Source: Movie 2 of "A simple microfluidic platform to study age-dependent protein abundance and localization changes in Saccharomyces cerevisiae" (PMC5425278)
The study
The authors combine a commercial microfluidic device (CellASIC ONIX) with a genetic tool, the Mother Enrichment Program (MEP), to follow individual budding yeast mother cells as they age.

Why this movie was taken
It is part of the basic description of the platform; Movie 1 is the wild-type counterpart. Cells carry the MEP: Cre recombinase fused to an estradiol-binding domain, expressed from a daughter-specific promoter. Estradiol sends Cre to the nucleus, where it is designed to disrupt two essential genes, UBC9 and CDC20, in daughter cells. Cells are held in a flat monolayer under flowing synthetic complete medium. In the described protocol, plain medium flows for 60 min, then medium with 1 µM estradiol for 34 h. Single bright-field view, no fluorescence shown. The methods give one image every 20 min for 35 h; this file has 90 frames, no printed clock and no scale bar, so its exact time span is unsure. The exact strain is not stated.

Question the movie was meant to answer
How do founder cells and their descendants grow and divide in the device when the MEP is switched on?

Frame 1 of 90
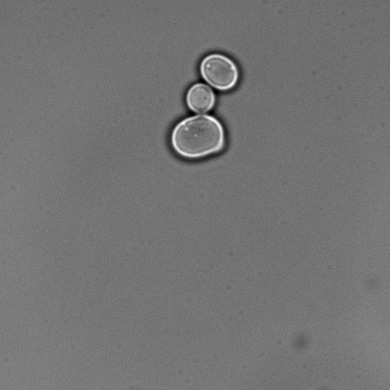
Budding yeast divides asymmetrically: a mother cell builds a bud through a narrow neck, passes it a nucleus and organelles, then separates from it by cytokinesis and septum breakdown. The mother keeps most ageing factors and can repeat this only a limited number of times, about 20–30 in many lab strains, while her daughter starts with a nearly full lifespan. Normally daughters soon bud too, and their exponential growth would bury the founder. The MEP targets that step. Estradiol lets Cre into the nucleus, and because Cre is made only in new daughters, they should lose UBC9 (the SUMO-conjugating enzyme) and CDC20 (the APC/C activator that triggers anaphase). In other work such daughters arrest in mitosis, often large-budded, sometimes after using up inherited protein, while mothers keep budding.

Here the founders appear intact and probably proliferating, with smooth refractile walls and a few bright granules, perhaps lipid droplets. The largest cell meets a small round one at a narrow junction, which fits a large bud or a just-released daughter; bright field cannot show whether cytokinesis is complete. A blunt corner on the large cell may be a new bud or an old division site. The oval third cell touches the small one, its ancestry unknown. By protocol, estradiol has probably not yet arrived.

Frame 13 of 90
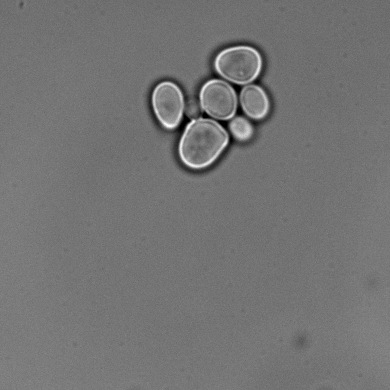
The founder mother keeps cycling. She starts a new bud beside the junction with the small round cell by about frame 5, which implies that cell was already a separate daughter. The bud enlarges into an oval cell that swings away from her by frame 11, and at frame 12 a faint new bud sits at nearly the same place, clearer by frame 13. Successive budding next to the last division site resembles the axial pattern of haploids, where septins and Bud proteins mark the old neck. The two buds are seven frames apart, roughly 2.3 h if images are 20 min apart. Her blunt corner never grew, so it is more likely an old site than a bud.

The small round first daughter enlarges before any bud appears near her, consistent with size control at Start. Two further small cells then emerge: one at frame 10 against the oval founder, probably its bud, and one at frame 11 against the first daughter's pointed end, probably hers. This does not show MEP failure: budding precedes the Cdc20-dependent step, and these cells may predate estradiol.

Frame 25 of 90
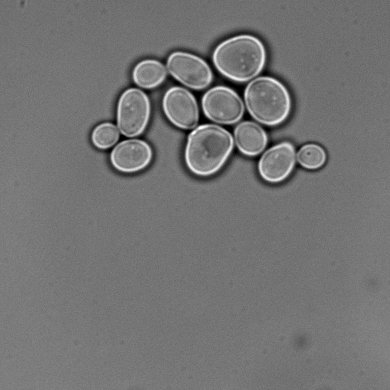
The founder mother is still cycling, but the descendants are dividing too, so the MEP has not yet stopped the lineage. Her faint bud grows out and is displaced, and by frame 19 another appears at the same site, again seven frames after the last (about 2.3 h at 20 min per image). Her earlier daughter buds by frame 14. A further bud at that end by frame 22 is probably its second, implying that it completed a division. The younger daughter also appears to bud at frame 22. If estradiol arrived on schedule, inherited Ubc9 and Cdc20 or delayed recombination could explain these divisions.

The central first daughter makes a second bud at frame 20, beside the place where the earlier lower cell grew. That cell had moved off by then, which supports this daughter as its parent and suggests that she too has divided once. The earlier cell has its own bud from frame 22.

The oval founder and its touching partner behave differently: both enlarge with no new bud visible. They may be a large-budded pair delayed before anaphase, while growth continues, but bright field cannot show their nuclei or whether they remain joined.

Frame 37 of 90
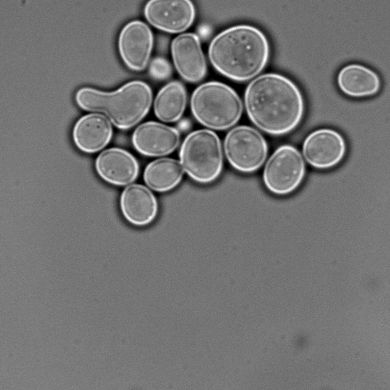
The lineage is splitting into cells that keep dividing and cells that only grow. The founder mother buds beside her previous site at frame 26 and again at frame 33, holding a seven-frame rhythm, so her polarity, mitosis and cytokinesis still cycle normally. One elongated daughter of hers at the cluster's edge cycles too: the bud she began near frame 22 moves off at frame 27, she rebuds at frame 29, that bud disappears from her side at frame 36, and a bright new one appears at the same end at once. She has therefore probably divided twice, although she is just the kind of cell the MEP should stop. The detached cell that appears at frame 36 may be her lost bud, carried off by flow.

By contrast, the oval founder and partner, the central first daughter and the three cells beyond it enlarge without adding any visible bud. Several sit in close pairs, as expected if biosynthesis continues while anaphase is blocked after Cdc20 or Ubc9 runs down. The arrest in the founder pair could fit if the partner is a bud, but bright field cannot establish this.

The founder's earlier daughter, which had already budded, turns pear-shaped and by frame 37 extends a long projection without a tight neck. Growth there is strongly polarised; it could be a misshapen, broad-necked bud or a shmoo-like projection, and its link to the MEP is uncertain.

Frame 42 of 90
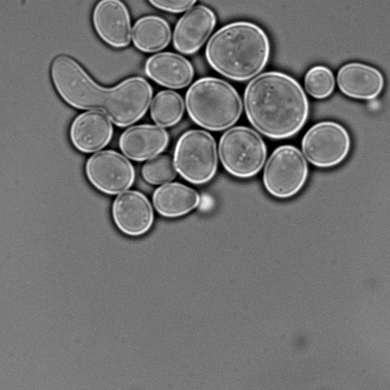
The founder mother completes another cycle on her usual rhythm. Her latest daughter swings away by frame 40 as a small bud appears at the same site, six to seven frames after the last, and it has become a sizeable bud by frame 42. That daughter buds almost at once, from the tapered end that faced its mother, which fits axial site selection. A daughter that may already carry disrupted UBC9 or CDC20 could still pass Start, since Cdc20 acts later, at anaphase.

Other descendants also enlarge buds, and the detached cell starts one. The round cell suddenly beside it is too large to have grown in one frame. It is probably the upper bud that vanishes from the cluster at the same step, which would mean it had separated and been carried there by flow.

The oval founder pair, central daughter and three cells beyond still add no buds, and the founder pair continues to grow. The projection on the pear-shaped cell lengthens and swells into a lobe as wide as the body, favouring a broad-necked bud over a shmoo; disturbed septin organisation is possible but untested here.

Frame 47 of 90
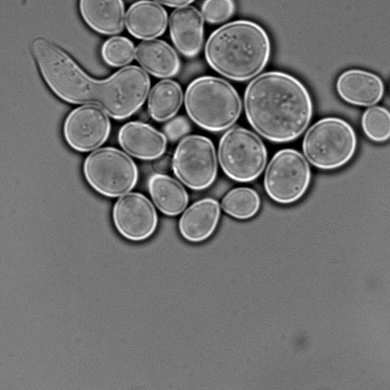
The founder mother finishes another division on schedule. Her large bud swings away at frame 46 and a faint new one appears at the vacated site, six frames after the last, so she still resets polarity, mitosis and cytokinesis. Her previous daughter's tip bud becomes a sizeable oval cell, and two descendants on the far side of the cluster start buds at frames 43 and 44. The second of these is the elongated edge daughter, which buds again at the end its last bud left at frame 42. It is at least its fourth bud, so this descendant has probably passed anaphase repeatedly. Another bud emerges near the small inner cell from about frame 45, probably from the oval cell whose tip brightens beside it. For most of these buds only Start is shown, not that anaphase follows.

The detached cell's bud keeps growing, while the round cell next to it vanishes at frame 46, probably washed away, which supports its being separate.

The founder pair, central daughter and cells beyond still add no clear bud, although the pair's partner and the outermost cell enlarge, as expected if growth outlasts division. The pear-shaped cell's lobe now lengthens into a tapered tip without a visible septum, so its growth has probably refocused at the tip rather than switching to all-round expansion.

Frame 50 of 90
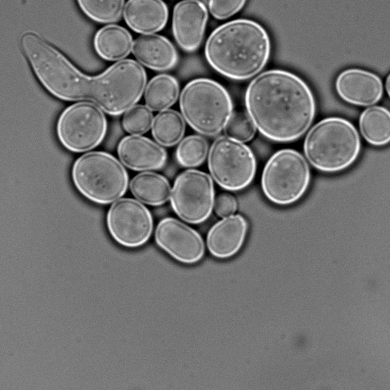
The central first daughter and the cell she has been paired with since about frame 20 break a long pause and both appear to rebud. At frame 48 a thin link is visible between them, and a small body starts on each side of it; by frame 50 both have rounded up to about half the width of the pair. Budding on both sides of one neck at the same moment is what axial budding would give if mother and bud re-entered G1 together after some 28 frames, about 9 h at 20 min per image. They may have finished a much delayed anaphase, or slipped out of arrest: in other work, switching off Cdk1 in metaphase-arrested yeast triggers rebudding without cytokinesis (PMC10120774). Which cell bears which bud is unclear, and nuclei are unseen.

The founder mother keeps her rhythm: the faint bud at her usual site becomes an oval bud by frame 50, still meeting her at a narrow neck. The descendant with the tip bud also shows division. Its oval partner leaves at frame 49, probably carried off by flow, and a small bud appears at once at the same tip, so the MEP had not yet blocked its anaphase. Residual Ubc9 and Cdc20, or late or failed recombination, could explain this. The pear-shaped cell still shows no septum, and its projection lengthens little.

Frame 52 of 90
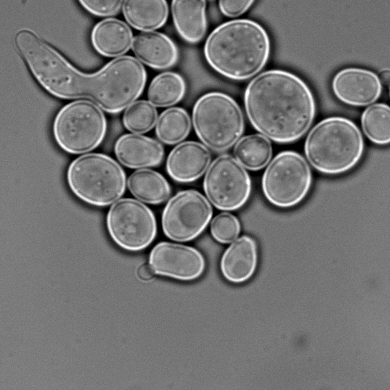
The dividing part of the lineage is still turning over. The founder mother's oval bud, still against her at frame 51, stands slightly apart by frame 52. That is six frames after it began and fits another division on her usual rhythm, though no replacement bud is clear yet. A large round compartment, almost certainly her vacuole, becomes prominent, as it did near frames 17, 24, 31 and 44, each time shortly before a new bud. Fusion of smaller vacuoles could explain this, with focus contributing; ageing cannot be inferred.

Her neighbouring elongated descendant starts a bud at one end at frame 51, and it is a distinct sphere by frame 52. The tip-budding descendant's new bud also enlarges, so both have passed Start and are building daughters, with anaphase untested this round.

The two buds at the central pair keep enlarging, and by frame 52 they and the pair converge on a single point, as expected if both grew beside the old neck. Neighbours shift outward, probably under that crowding. The founder pair adds no visible bud, and the pear-shaped cell still shows no septum.

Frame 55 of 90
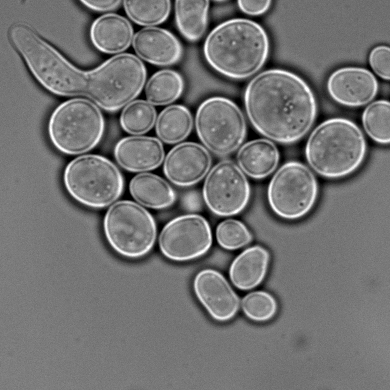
The dividing branch keeps completing cycles. The tip-budding descendant's round bud stands apart from it by frame 54, five frames after appearing. That suggests another cytokinesis and septum breakdown, so anaphase was probably not blocked this round. By frame 55 the released cell tapers toward its likely parent, either at its birth site or as a very early bud. The elongated descendant's bud enlarges quickly, and the two pivot together between frames 53 and 54, as expected if the neck still joins them. The detached cell's new bud also grows.

A small out-of-focus body appears beside the founder mother at frame 53 and enlarges by frame 55. It could be her next bud, about seven frames after the last, but the tapered oval cell beside it could also be the parent. Her vacuole becomes less distinct while a similar one sharpens in the tip-budding descendant, which argues against reading it as an ageing sign.

The founder pair still adds no bud. A faint line crosses the pear-shaped cell's waist at frame 55, perhaps a septum or organelle edge.

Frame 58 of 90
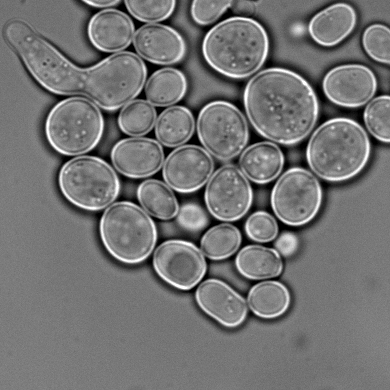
The founder mother and the still-dividing descendants all enter new rounds of budding. At frame 56 the single blurred body near her resolves into two. One rises into focus as an oval meeting her at a narrow junction by frame 58, so it is probably the bud she began around frame 53. The other swells beside the tapered oval cell and is probably that cell's own bud, which explains why the parent was ambiguous before.

The tip-budding descendant brightens at its tip at frame 56, and a bud grows there by frame 58, about seven frames after its last. That strengthens the case that it is cycling through anaphase repeatedly. Its released daughter rounds up, so the taper I described was not an early bud. The elongated descendant's bud keeps enlarging beside it, with separation unproven.

The founder mother's vacuole is large again, and such coming and going fits fusion and fission or focus. The founder pair and its large neighbours still add no clear bud, and the pear-shaped cell's waist line has not become a definite septum.

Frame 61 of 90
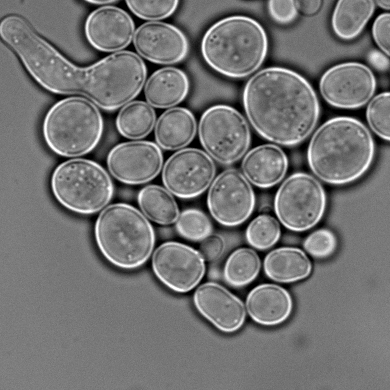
The founder mother finishes another division and rebuds at once. Her oval bud still meets her at frame 59, then swings aside at frame 60 as a small new bud appears at the vacated site, about seven frames after the last, and swells by frame 61. Her cell-cycle machinery therefore shows no lasting slowdown. A blurred body on her just-released daughter, on the side that faced her, is probably that daughter's own bud, repeating the rapid axial budding of an earlier daughter.

The tip-budding descendant's bud keeps growing, while its released round daughter apparently starts a first bud at frame 61, about seven frames after separation, probably after growing to pass Start. These new buds do not show that anaphase will follow.

The elongated descendant and its bud remain in contact ten frames after budding, with no rebudding; this could be early mitotic delay, but separation is invisible here. The founder pair still only enlarges, and the pear-shaped cell forms no septum.

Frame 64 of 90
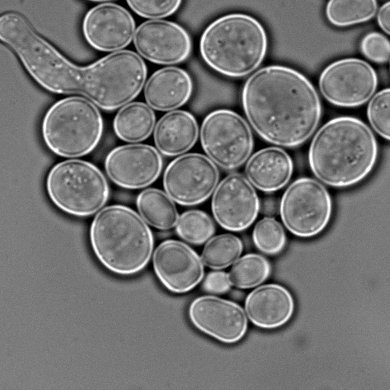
The founder mother and her recent descendants are building new daughters rather than dividing again. Her new bud swells from a small sphere to a sizeable oval by frame 64 while staying against her, as expected while secretion feeds growth through the neck. The blurred body on her previous daughter also enlarges and stays at that daughter's tapered end as she shifts, which supports it being the daughter's own bud. The round daughter's bud grows too, partly out of focus, confirming that it passed Start.

The tip-budding descendant and its bud both vanish at frame 63, having been intact one frame earlier. Flow probably carried them off, perhaps still joined; this is neither death nor MEP arrest, but it ends our record of that cycling cell.

A faint body appears between the elongated descendant and its partner at frame 63. If it is a new bud from either cell, my suggested mitotic delay weakens. The large founder pair still adds no clear bud, and the pear-shaped cell shows no septum.

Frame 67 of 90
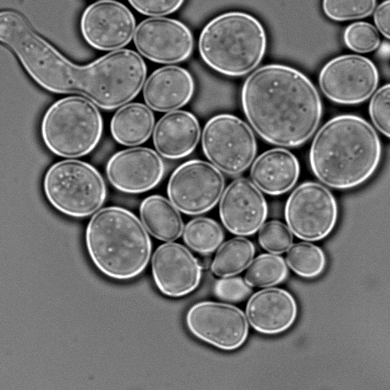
The founder mother completes another division and immediately starts the next bud. Her oval daughter, still against her at frame 65, shifts away at frame 66 as a tiny bud appears at the vacated site and becomes clearer by frame 67. That is about six frames after the last, so she shows no sign of slowing. Her large vacuole loses definition as this bud emerges, much as it did near frame 53. In other work, vacuoles remodel and send segregation structures into new buds; a cell-cycle link is plausible here, though focus also matters.

Her previous daughter's bright, blurred bud grows at its tapered end. The round daughter's likely bud becomes sizeable and sharpens at frame 66 as the pair pivots outward, still touching at a narrow junction; separation cannot be judged.

The faint body near the elongated descendant is no longer distinguishable as the blurred bud moves over it, leaving that cell's mitotic delay unresolved. The large founder pair adds no clear bud, and the pear-shaped cell shows no septum.

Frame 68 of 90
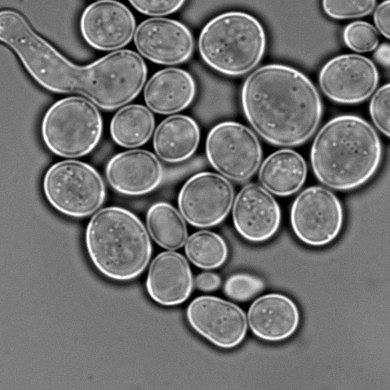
The founder mother is still building her current bud while several of her recent progeny leave the record at once. Four cells beside her vanish in a single step: her just-released oval daughter, the previous tapered daughter, and the round daughter with its likely bud. No debris is visible and neighbouring cells are pushed apart, so a surge of flow probably swept them away. This is neither lysis nor MEP arrest, although it removes dividing descendants much as a working MEP should limit them.

The tapered daughter's blurred bud stays behind as a teardrop, its point facing where that parent lay. The parent had therefore probably completed anaphase and cytokinesis, about seven frames after budding, although flow could have torn a late neck.

The founder's bud stays against her and enlarges from a speck to a small oval as she pivots, partly by coming into focus. Elsewhere, the loosened cells reveal a blurred elongated body beside an inner descendant, perhaps a polarised bud, origin unknown. The large founder pair still adds no bud.

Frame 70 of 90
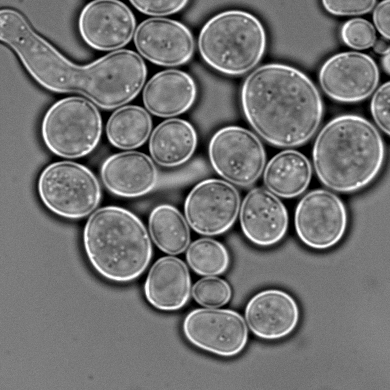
The founder mother is in the bud-growth phase of another cycle. Her bud, first seen at frame 66, enlarges from a small oval to a daughter-sized cell by frame 70 while still meeting her at a narrow junction, as expected if secretion through the neck is feeding its surface. Four frames in, she is on her six-to-seven-frame rhythm, so division is not yet due.

The teardrop cell comes into focus and rotates upright at frame 69, then is gone by frame 70, most likely swept off whole. Its independent movement supports my view that it had been freed from its parent, though not how.

The elongated descendant and its round partner turn as the new bud pushes past, but stay in contact with no clear rebudding, nineteen frames after that bud began. That strengthens the case for mitotic delay, possibly from MEP action, with their nuclei unseen. In the detached group, a small new body appears between two cells by frame 70, probably a bud of uncertain parentage. The large founder pair still adds none.

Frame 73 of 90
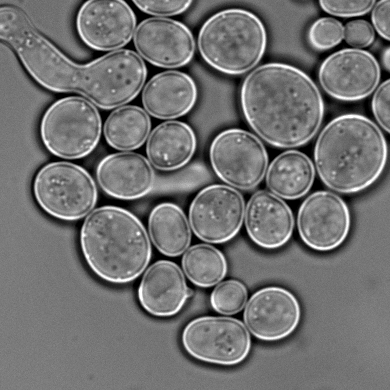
The founder mother completes another division and rebuds at once. Her bud stays against her through frame 72, gaining little size after its fast early growth, as expected when polarised secretion winds down before and during mitosis. At frame 73 the daughter stands apart and a tiny bud protrudes at the vacated site, seven frames after the last, so her axial cue and rhythm persist. Her vacuole is large and sharply bounded at frames 71 and 72, then becomes irregular as this bud emerges. The same order preceded several earlier buds, including those of frames 19, 26, 33, 46, 60 and 66, which makes a cell-cycle link likely, though focus could contribute.

In the detached group, a narrow neck at frame 71 shows the small body to be the bud of the round cell beside it, and it roughly doubles in diameter by frame 73. That young cell has therefore passed Start. The blurred body beside the inner descendant extends slightly, consistent with slow polarised growth.

The elongated descendant and its partner still show no rebudding, twenty-two frames after that bud began, further supporting mitotic delay. The large founder pair adds no clear bud, and the pear-shaped cell shows no septum.

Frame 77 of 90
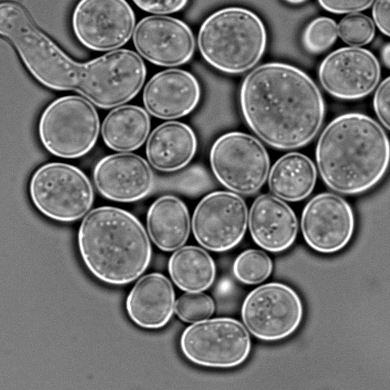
The founder mother is in the fast-growth phase of another bud. The tiny bud of frame 73 becomes a small sphere by frame 74 and a sizeable oval by frame 77, still meeting her at a narrow junction. That rise within four frames fits polarised secretion through the neck, and her division is not yet due on her usual rhythm.

Her just-released daughter is pushed outward as this bud fills the space. A bright, out-of-focus body shows at the daughter's inner side at frame 76 and lies clear of the founder's bud at frame 77. It is probably the daughter's own bud at her birth end, as in two earlier daughters, though a neighbour could be the parent. Start therefore probably still works in young daughters; anaphase remains untested.

The detached group's small bud enlarges further, and the blurred body by the inner descendant swells at its far end, unless focus explains it. The elongated descendant and partner show no rebudding after twenty-six frames; the large founder pair adds no bud, and the pear-shaped cell shows no septum.

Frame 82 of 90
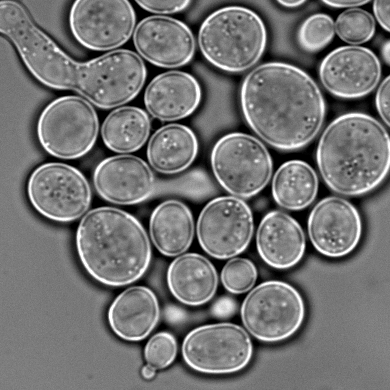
The founder mother completes another division and probably starts her next bud. Her oval bud stays beside her through frame 80 while her large, sharply bounded vacuole of frame 78 becomes irregular. The daughter pivots at frame 81 and stands apart by frame 82. A blurred body enters the vacated site at frame 81 and brightens, most likely her new bud, about eight frames after the last. Vacuole remodelling has now accompanied most of her budding events, which strengthens a cell-cycle link. She has made about twelve visible buds, with no clear slowing.

The released daughter carries a small bud by frame 82, so it passed Start almost immediately, as earlier daughters did. Cdc20 loss would not prevent that; whether it can reach anaphase is untested.

The bright body near the previous daughter enlarges and briefly sharpens into a round cell at frame 81, supporting a real bud, though its parent remains uncertain. The elongated descendant and its partner still do not clearly rebud, thirty-one frames on, and the large founder pair adds no bud.

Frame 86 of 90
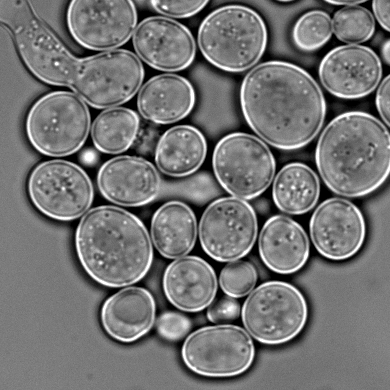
The founder mother is in the bud-growth phase of another cycle. The blurred body by her vacated site rises into focus and swells into an oval beside her by frame 86, which supports it being her bud, five frames after it appeared. Her vacuole, folded at frames 82 and 83, is again a large, sharply bounded sphere from frame 84. It therefore probably refills while the bud grows, completing the cycle I suggested.

Her released daughter's bud expands rapidly through frame 85, fading as it leaves focus, so polarised secretion works in this very young cell. Mother and bud then vanish together at frame 86, most likely swept off, leaving anaphase untested.

Near the pear-shaped cell, a small dark body becomes a granular patch as three intact neighbours move apart. An out-of-focus growing bud would explain the pushing; material from a lysed cell is also possible. A bright body beside the same group, faint at frame 85 and distinct at 86, is probably another bud, parent unknown. The large founder pair adds none.

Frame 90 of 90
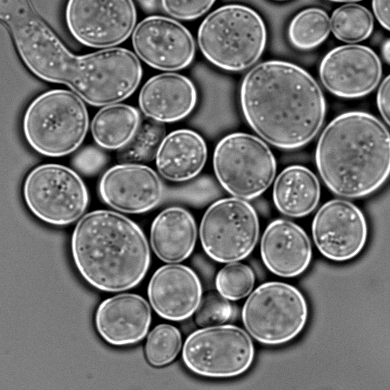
The founder mother is finishing another cycle as the record ends. Her bud comes into sharp focus by frame 87, then pivots from its birth site at frame 88, seven frames after it appeared. That matches earlier divisions, although the two still touch and no replacement bud is clear, so separation is likely but unproven. Her spherical vacuole becomes irregular from frame 87 and indistinct by frame 90, again near the expected division.

The granular patch near the pear-shaped cell enlarges steadily into an oval body, so an out-of-focus growing cell or bud now fits better than the lysed material I had considered. The bright body beside that group also swells, and neighbours are pushed apart, so some descendants probably still pass Start. The large founder pair only persists, without budding.

Overall, the founder cycles steadily while descendants vary: some divided repeatedly, others enlarged without clear division. That fits delayed or incomplete MEP arrest, but washout also limited crowding, and neither recombination nor nuclei are visible.

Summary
Budding yeast mothers reuse their division machinery to make daughters through a narrow neck. The MEP should spare mothers and block daughters at anaphase by disrupting UBC9 and CDC20. The cell I followed as founder mother makes about twelve buds, first seen near frames 5, 12, 19, 26, 33, 40, 46, 53, 60, 66, 73 and 81. Her intervals are mostly seven frames (range six to eight), about 2.3 h if images are 20 min apart; they do not lengthen clearly, and most buds emerge beside the previous site. Her descendants diverge. Many bud, and two cycle visibly: an elongated edge daughter rebuds at frames 29, 36 and 44 as earlier buds leave, and the tip-budding cell releases partners at frames 49 and 54. Others enlarge without clear division from about frames 25–37. The oval founder and its partner, paired since about frame 10, never visibly bud again, and by frame 90 each is at least twice as wide as the oval founder was at the start. Biosynthesis therefore continues where division has apparently stopped. Flow probably removes cells at frames 36, 42, 49, 63, 68, 70 and 86, so the remaining cluster undercounts proliferation.

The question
Together with its control, the movie answers much of it. In the wild-type Movie 1, a similar start of two cells and a bud covers nearly the whole field by about frame 61 (helped late by cells drifting in), then packs into several layers. Here cells cover about as much area as in the control until roughly frame 40, then fall behind: about 61% of the field at frame 61 and 76% at frame 90, partly through enlargement rather than number. One founder divides steadily throughout (frames 5–90), as MEP predicts for a mother; her interval is no longer than the eight to nine frames between early buds of two control mothers. Restriction of descendants is slow and uneven: some appear to stop dividing, others divide well after estradiol should have arrived (frames 36–54), suggesting residual protein, or late, incomplete or failed recombination. The oval founder's long pause is not predicted if it was already a mother when Cre became active; it may have been a daughter carrying Cre. Washout also limits crowding. Without visible nuclei, recombination or a confirmed estradiol time, no single arrest can be assigned to the MEP.

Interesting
The founder's vacuole is large and round one to three frames before most new buds (for example frames 17, 24, 31, 44, 51, 58, 64, 72 and 78) and irregular as each appears. This could be cell-cycle-linked vacuole fragmentation and inheritance; in other work vacuoles enter small buds 10–20 min after bud emergence (PMC8627559). I am fairly confident of the pattern, less of its cause, since focus also varies. Vph1-GFP with a septin marker and z-stacks would test it.

The central first daughter and her partner pause from about frame 20, then two buds start together at frame 48 on either side of the link between them. They may have completed a very late anaphase or slipped from arrest. The paired emergence is clear, its cause is not. Labelled histone, Clb2 and Myo1 would show whether nuclei divided and cytokinesis occurred first.

Some of the founder's daughters bud almost as soon as they move away (frames 40–42, 60–61 and 82), whereas the tip-budding cell's daughter takes about seven frames (54–61). Larger birth size may let them pass Start at once, or they may remain attached through G1. Whi5 and Myo1 reporters with volume measurements would separate these explanations.

The pear-shaped cell extends a broad-necked projection from about frame 34 and never shows a definite septum. Prolonged polarised growth with disturbed septins is possible; my confidence in this is low. Cdc3-GFP, labelled nuclei and SWE1 deletion, compared with and without estradiol, would test whether this reflects a morphogenesis defect or MEP activity.

